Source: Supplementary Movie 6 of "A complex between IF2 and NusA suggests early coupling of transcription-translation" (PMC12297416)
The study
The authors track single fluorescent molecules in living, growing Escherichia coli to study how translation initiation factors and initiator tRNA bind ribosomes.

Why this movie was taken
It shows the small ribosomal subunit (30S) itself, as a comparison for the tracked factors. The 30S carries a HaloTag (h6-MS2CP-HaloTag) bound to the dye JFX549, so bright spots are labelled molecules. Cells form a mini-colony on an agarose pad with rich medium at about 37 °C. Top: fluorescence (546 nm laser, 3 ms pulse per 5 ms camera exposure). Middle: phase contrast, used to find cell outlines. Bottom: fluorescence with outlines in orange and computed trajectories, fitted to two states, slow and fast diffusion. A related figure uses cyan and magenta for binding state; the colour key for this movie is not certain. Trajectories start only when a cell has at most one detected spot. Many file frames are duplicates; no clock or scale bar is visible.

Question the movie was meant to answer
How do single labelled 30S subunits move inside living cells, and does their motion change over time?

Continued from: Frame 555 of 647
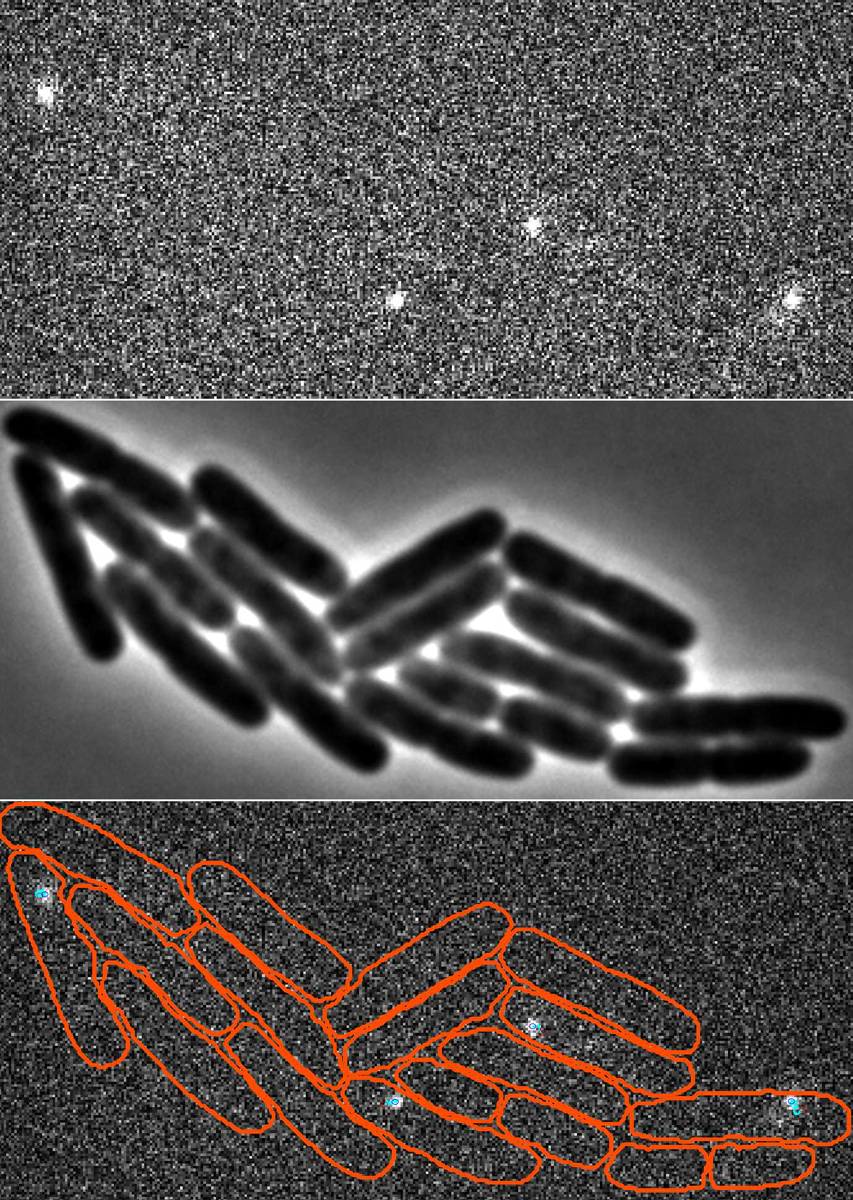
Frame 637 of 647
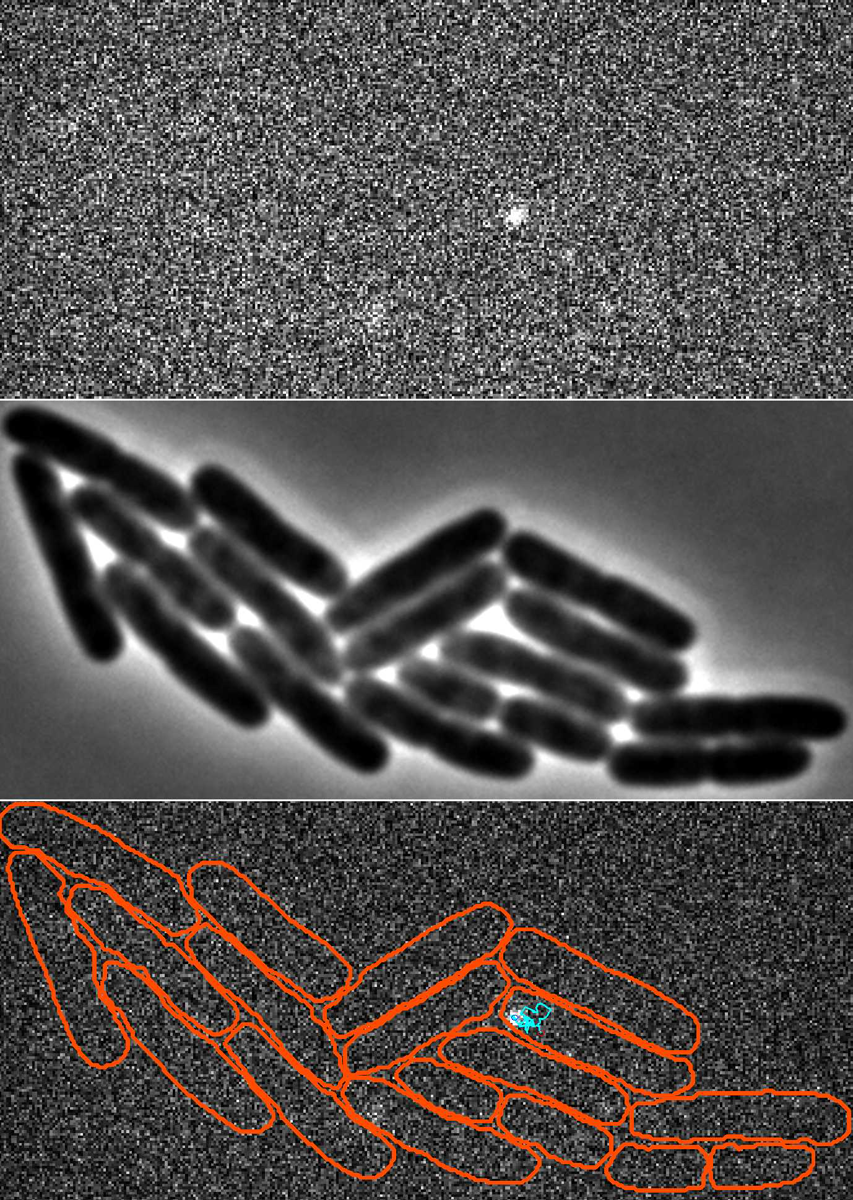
Bleaching nearly ends the record, and the last bright 30S is a mobile one. In the cell below the upper right one, it stays compact but moves back and forth over about a cell width near its pole, filling out one tangled track. Its apparent diffusion, near 0.9 µm²/s with a wide error, is well above that of the stillest 30S and at least that reported for free subunits, although the overlay draws it as slow. It may be a free 30S confined near the pole, or one in an unusually mobile carrier; its staying near the pole for this short time does not decide between them. A fainter 30S nearby, close to the lower edge of that cell, flickers between compact and hazy.

In the lower central cell, the 30S keeps to its slow, tight track, dims, then lingers as local haze after its track ends. Because the haze stays put, defocus fits better than release.

The leftmost and rightmost 30S, both slow until then, vanish from compact spots, most likely bleached. At the right, the haze faded first while the compact 30S stayed, supporting two separate molecules there. Slow and more mobile 30S thus coexist to the end, but none is drawn as entering the fast state.

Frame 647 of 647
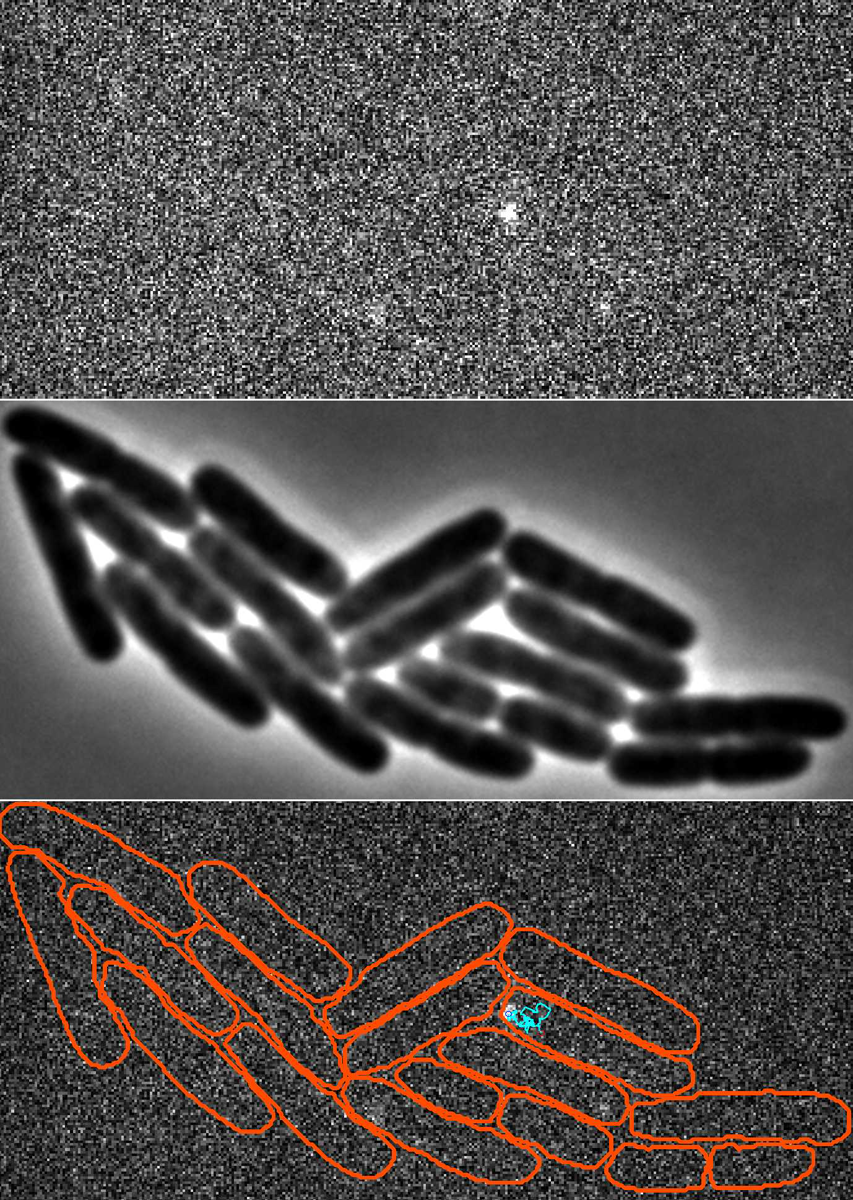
The last bright 30S subunit ends the record without a visible change of state. In the cell below the upper right one, it stays compact and takes only small back-and-forth steps, finishing slightly closer to its pole and adding little to its track. This closing stretch covers only a handful of exposures, a few hundredths of a second, too short to tell a 30S held in a 70S or polysome from a free one that happens to have moved little.

The fainter 30S near that cell's lower edge brightens into a small spot, then fades to haze. Another weak 30S signal, near the far pole of the cell beneath, comes and goes. The haze in the lower central cell stays in place. All three are too dim to assign to binding or release.

Mean dwell times from other work are about 23 s on mRNA, measured for the 50S and similar for the 30S, and about 2 s free for the 30S [PMC8986856]. The whole movie spans probably under two seconds, so most single 30S should not switch within it, and the predominance of slow motion is what a mostly translating pool would show.

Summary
A 30S subunit binds mRNA with the help of initiation factors and initiator tRNA, joins a 50S to translate, and is recycled afterwards. In other work it diffuses near 0.1 µm²/s on average and about 0.4 µm²/s when free, with over 90% bound [PMC8986856]. No clock is visible, so I give times as file frames; if each distinct image is one 5 ms exposure, the movie lasts about 1.6 s. At frame 1, many cells hold several labelled 30S, some compact and some hazy. Bleaching thins them, and by frame 153 single 30S carry short, local tracks in several cells. From about frame 285 to 339, one 30S speeds up and crosses much of its cell's width while a neighbour barely moves. Near frame 405 a 30S lights up in a cell that had shown none, and goes dark after 465. Between frames 401 and 601 another 30S, in the lower central cell, changes from mobile to slow. Four cells retain a clear compact 30S at frame 555. By frame 647 one bright 30S remains, its tangled track spanning about a cell width near the pole. The phase image is a single still, so it carries no information on growth.

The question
This movie answers it partly. Most trackable 30S move slowly and locally, at roughly 0.03–0.15 µm²/s, as expected if carried by translating 70S or polysomes. The fitted overlay draws every track in the slow state in every frame, whereas the IF1 companion movie draws mostly fast steps. Yet slow is not uniform: the upper left 30S (frames 155–277) and the last survivor (555–647) move about ten times faster than the stillest ones, and the two 30S above change mobility within the record. These are candidates for release and capture, but each rests on a few dozen positions, and blur or a swapped molecule could mislead. Haze is poor evidence of release, since a free 30S moves only about 0.07 µm during a pulse. Bleaching ends many tracks, so free fraction and binding times need the fitted analysis of many trajectories.

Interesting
First, the 30S in the cell below the upper right one becomes more than ten times as mobile near frame 285, while its neighbour does not change. This may be release from mRNA, or a polysome losing a tether; I have moderate confidence in the change and low confidence in the cause. With about 23 s per bound period [PMC8986856], few releases are expected here. Many tracks of a 30S with a mutated anti-Shine-Dalgarno, which stays mostly free, would calibrate it, and a labelled 50S leaving at the same moment would test it directly.

Second, several 30S blur and resharpen locally (frames 309–637). This is probably axial movement. Three-dimensional tracking could test it. Coat protein off the ribosome would also blur, and in cells lacking the rRNA hairpin it diffuses about a hundred times faster [PMC8986856], so its share can be measured.

Third, one upper cell shows no clear 30S except the abrupt, immobile one at frames 405–465, while the rightmost starts with several. Cells may differ in tagged-subunit content, dye uptake, dark dye or earlier bleaching; the contrast is clear, its cause uncertain. Saturating labelling alongside a second ribosome marker would test it.

